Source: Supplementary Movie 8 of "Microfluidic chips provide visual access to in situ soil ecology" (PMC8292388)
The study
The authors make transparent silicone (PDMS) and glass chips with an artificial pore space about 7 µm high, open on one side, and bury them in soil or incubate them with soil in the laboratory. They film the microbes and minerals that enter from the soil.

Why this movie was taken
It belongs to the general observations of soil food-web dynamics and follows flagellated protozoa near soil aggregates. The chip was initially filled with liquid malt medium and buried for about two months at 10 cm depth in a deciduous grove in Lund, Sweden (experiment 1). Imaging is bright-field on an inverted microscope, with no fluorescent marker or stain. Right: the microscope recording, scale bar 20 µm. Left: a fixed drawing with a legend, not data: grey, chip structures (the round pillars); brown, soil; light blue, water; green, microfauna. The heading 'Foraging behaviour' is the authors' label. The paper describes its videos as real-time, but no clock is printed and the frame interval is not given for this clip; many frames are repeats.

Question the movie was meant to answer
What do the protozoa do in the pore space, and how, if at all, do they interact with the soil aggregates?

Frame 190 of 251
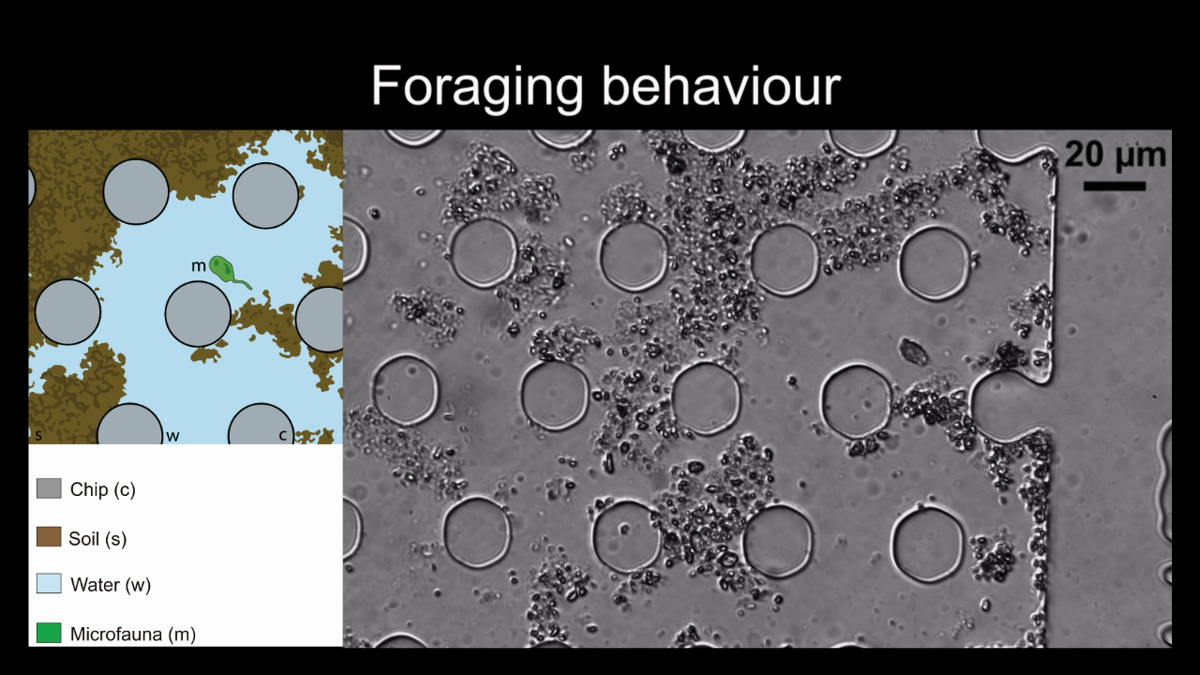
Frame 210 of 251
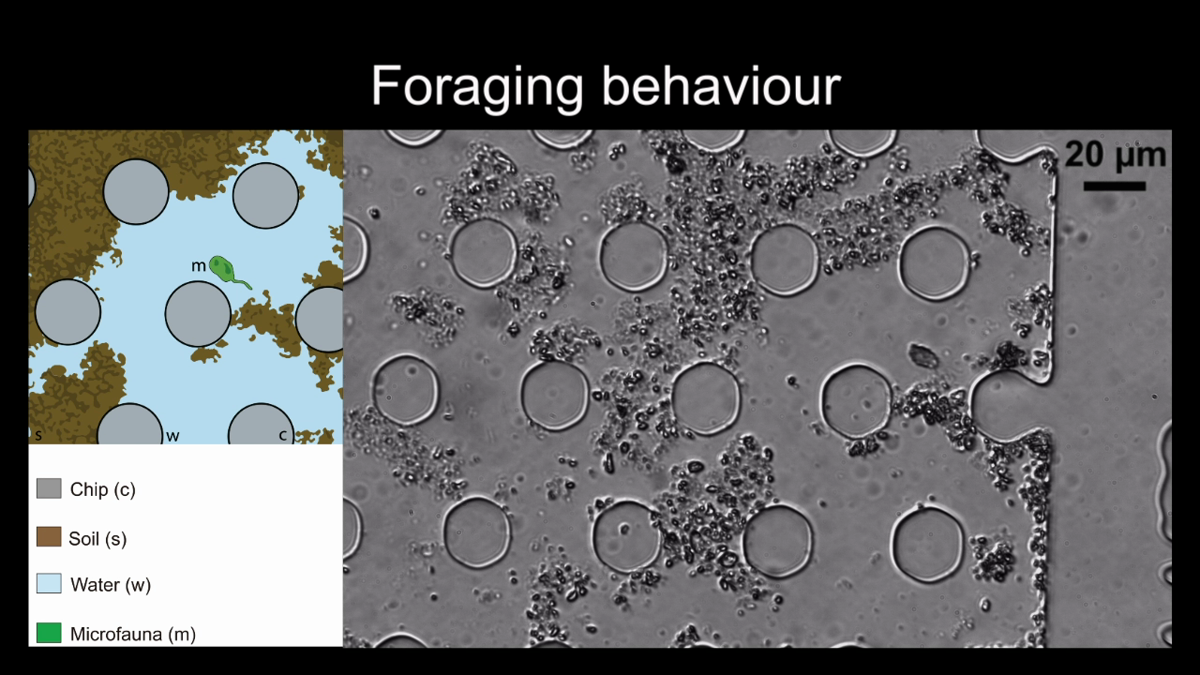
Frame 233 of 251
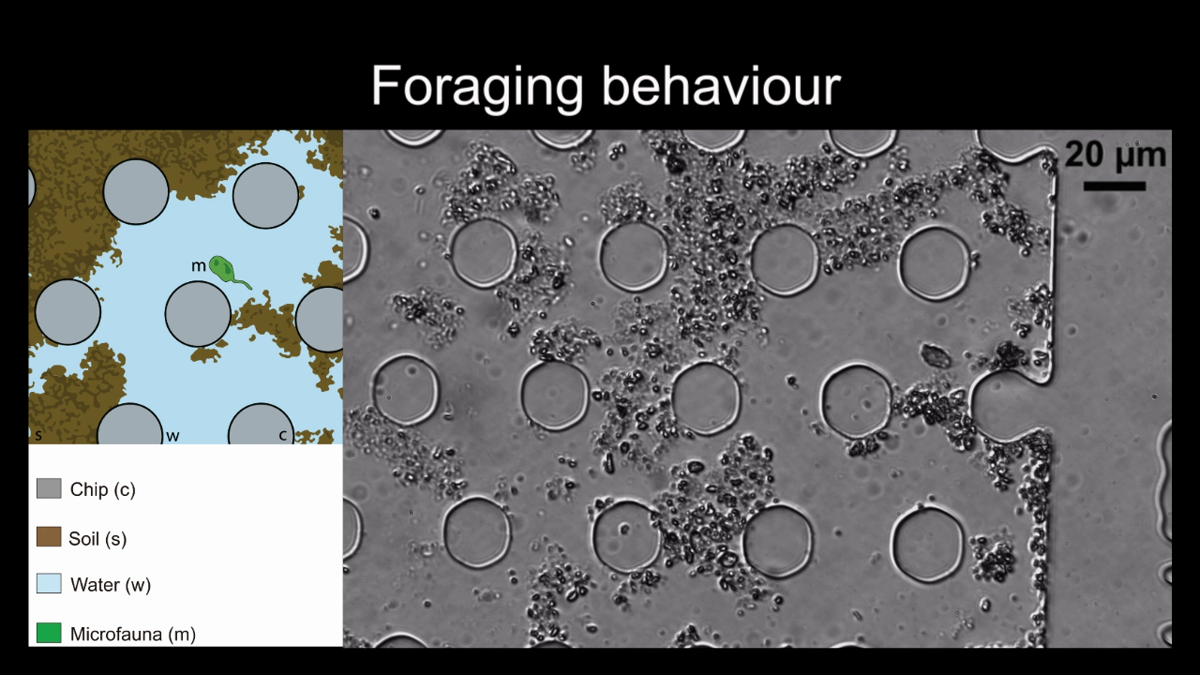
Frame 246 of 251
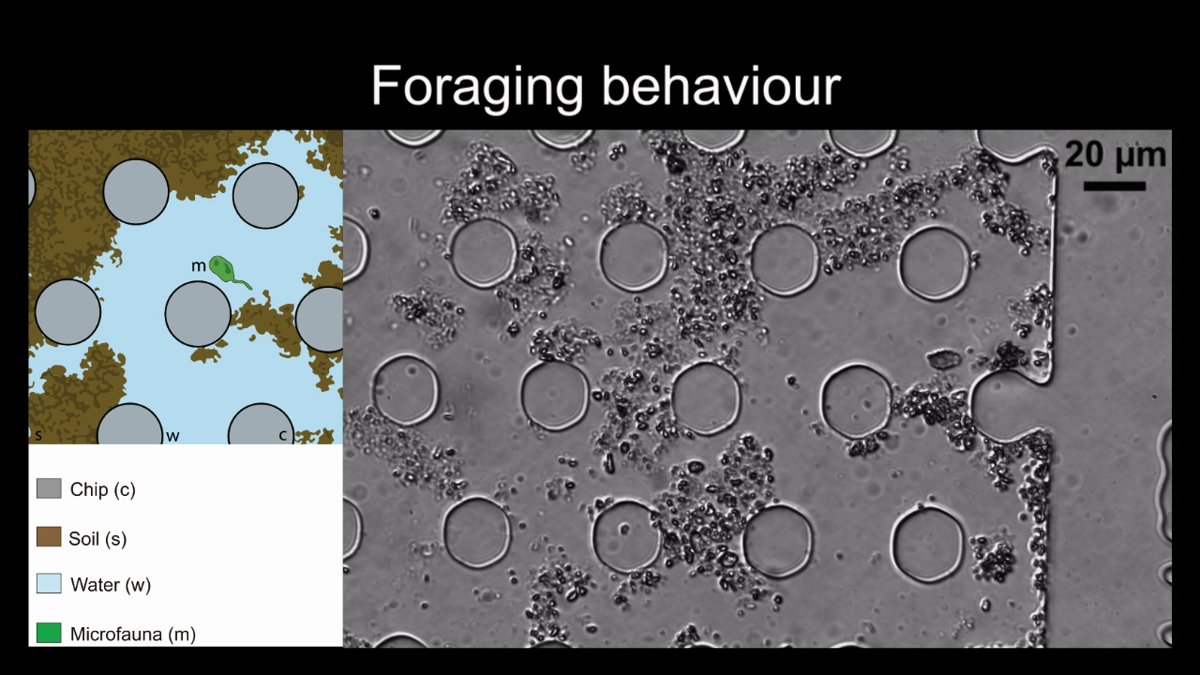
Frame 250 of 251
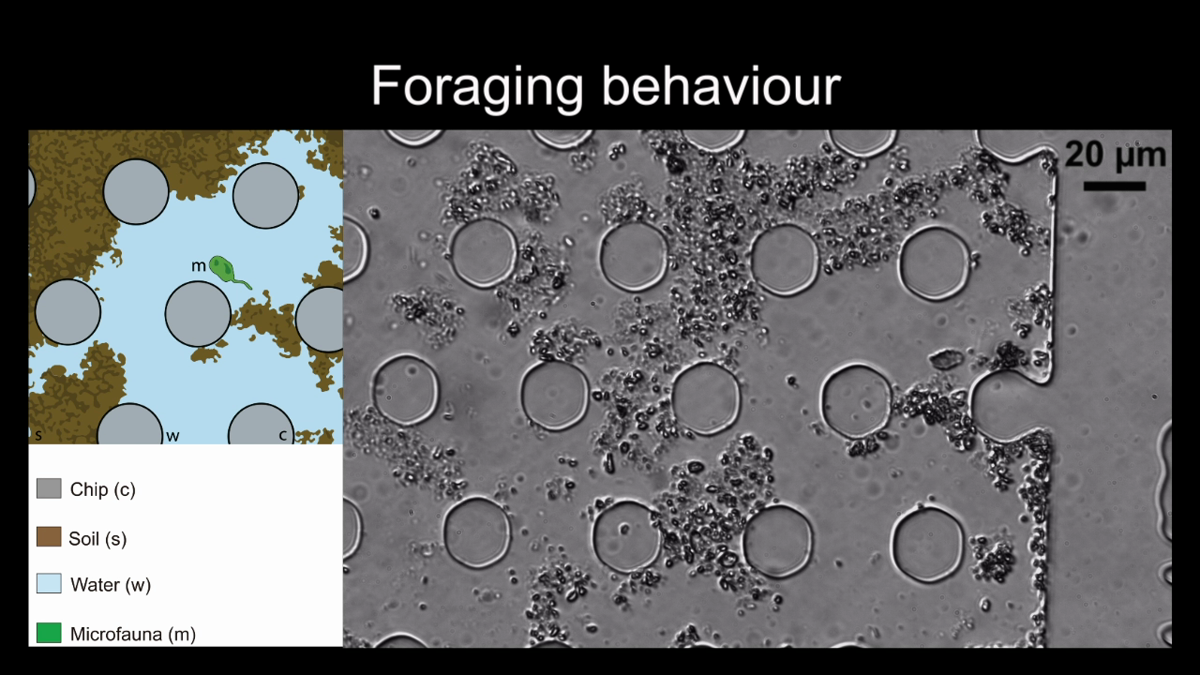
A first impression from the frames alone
Loose grains shift under the flagellum and partly recoil when it leaves. Seen: outer grains that had kept their places shift by about 0.5-1 µm while the flagellum lies over them. One returns completely and others partly by 246, and the packed core never moves. Inference: loose particles in bulk water would not spring back at this scale, so the grains may be tethered by a soft, partly elastic matrix, perhaps bacterial slime or extracellular polymer. The protist would then be testing, and slightly reshaping, the soft rim of a soil aggregate. Flow returning to its earlier pattern, or the cell dragging the grains back, are alternatives.

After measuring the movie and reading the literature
Soil grains lean toward a flagellate, partly return
When one soil flagellate laid its flagellum along the edge of a clump of soil grains, a few outer grains shifted by about half a micrometre, mostly toward the cell, and when the flagellum swung away one returned almost completely and the others only partly.

As one flagellate works along the edge of a soil aggregate, a few outer grains shift and then wholly or partly return. This rests on one cell and one encounter. What pulls the grains, and what holds them, cannot be tested in this movie: it has no tracers, stain or clock.

I measured the 107 unique frames against the quiet period before the encounter. A large outer grain wanders less than 0.05 µm until frame 170, reaches 0.46 µm at frame 202 and is within about 0.06 µm of its place at 247-251. Three other patches, the right rim, the rim tip and a cluster by the wall, shift by about 0.6, 1.0 and 0.2 µm and return only partly. The rim values are approximate because flagellum and cell overlap them. Core, pillars and a distant aggregate stay within 0.04 µm, which excludes drift. The motion starts at about frames 170-174, earlier than the first reader wrote, when the flagellum swings out along the rim.

Three of the four patches lean toward the cell, while the cell advances. The fourth, the rim tip, later moves away from the cell's front end, with a poor match. All four relax in the step from 245 to 247, after which the flagellum is seen swung clear. The large grain had already eased and risen again before that, and its direction did not follow the cell's tip. A grain hinged to its neighbours could behave so, but that is inference. The right rim overshoots its start, which a plain spring would not do.

I favour elastic links for at least some grains, about 75%. The load may be flagellar traction, about 45%: Chlamydomonas flagella carry beads and pull the cell forward. A current drawn toward the cell is nearly as likely, about 35%; one loose particle not drawn in argues against it only weakly, and contact with the large grain was never seen. Slime is a plausible link but unidentified, and 'testing' the aggregate is a purpose no movie shows.

In Movie 20, of 25 listed aggregate blocks moved while a ciliate passes, 15 return more than halfway and 6 hardly at all, a rough count. No other flagellate contact was testable. The paper reports ciliates moving aggregates and flagellates foraging near them; Fig. 1i is a still. I found no precedent for the reversible shift by a flagellate, and rate it a new case of known kinds, modest in interest.

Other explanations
1. Current toward the cell displaces linked grains (about 35%). For: attached flagellates can draw water toward themselves; the large grain moves without visible contact. Against, weakly: one loose dark particle about 8 µm away goes up-right from (965,362) to (969,356) over 140-217, not to the cell; it may itself be held, and one particle is not a flow map. The still bright spot at (946,353) may be stuck and decides nothing.
2. Squeeze by the cell body in the 7 µm chamber (about 5%): should push grains away, yet 3 of 4 patches lean toward the cell.
3. Optical overlap (about 5% for the large grain; larger for both rim patches): the large grain's edge moves in the kymograph and returns while the cell stays close.
4. Other causes, including local focus change (about 10%).
Separately, the return could come from an opposite pull or flow instead of elasticity (about 20%): the cell turns in the same step. Near-exact return of the large grain speaks against it; the right rim's overshoot speaks for it.
Drift is excluded by controls.

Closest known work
Nearest for aggregates: PMC8292388 (source, passages opened): ciliates move aggregates; new here is a flagellate doing so reversibly, in one encounter.
Nearest for mechanism: PMC3679542 (passages opened): Chlamydomonas flagella bind and move microspheres, and gliding is a pull by the leading flagellum, with mean peak forces of 21-25 pN. Different: laboratory alga and beads; the present species is unknown and contact is unproven.
PMC12423646 (passages opened): feeding currents toward attached flagellates, supporting the rival.
PMC6064872 (passages opened): microbial EPS and soil aggregation; no live single-grain recoil in the passages read.
PMC12676721 (search listing only): soil chip with a ciliate, community change.
What is left as new: displacement and partial recoil of natural aggregate-rim grains beside a flagellate. Ten searches found no precedent, but non-open work, including on Peranema, was not reachable.

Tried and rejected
Drift, global focus and repeated frames: rejected by unique-frame selection and static controls. Direction following the cell tip: not supported (Spearman 0.33, p = 0.07 and -0.67). First cell segmentation merged with the rim after frame 202; tip path taken from the redone version. Loose particle near (965,358): template tracking unreliable, centroid used. Force or stiffness: not claimed, since there is no clock and the baseline is near the registration floor.

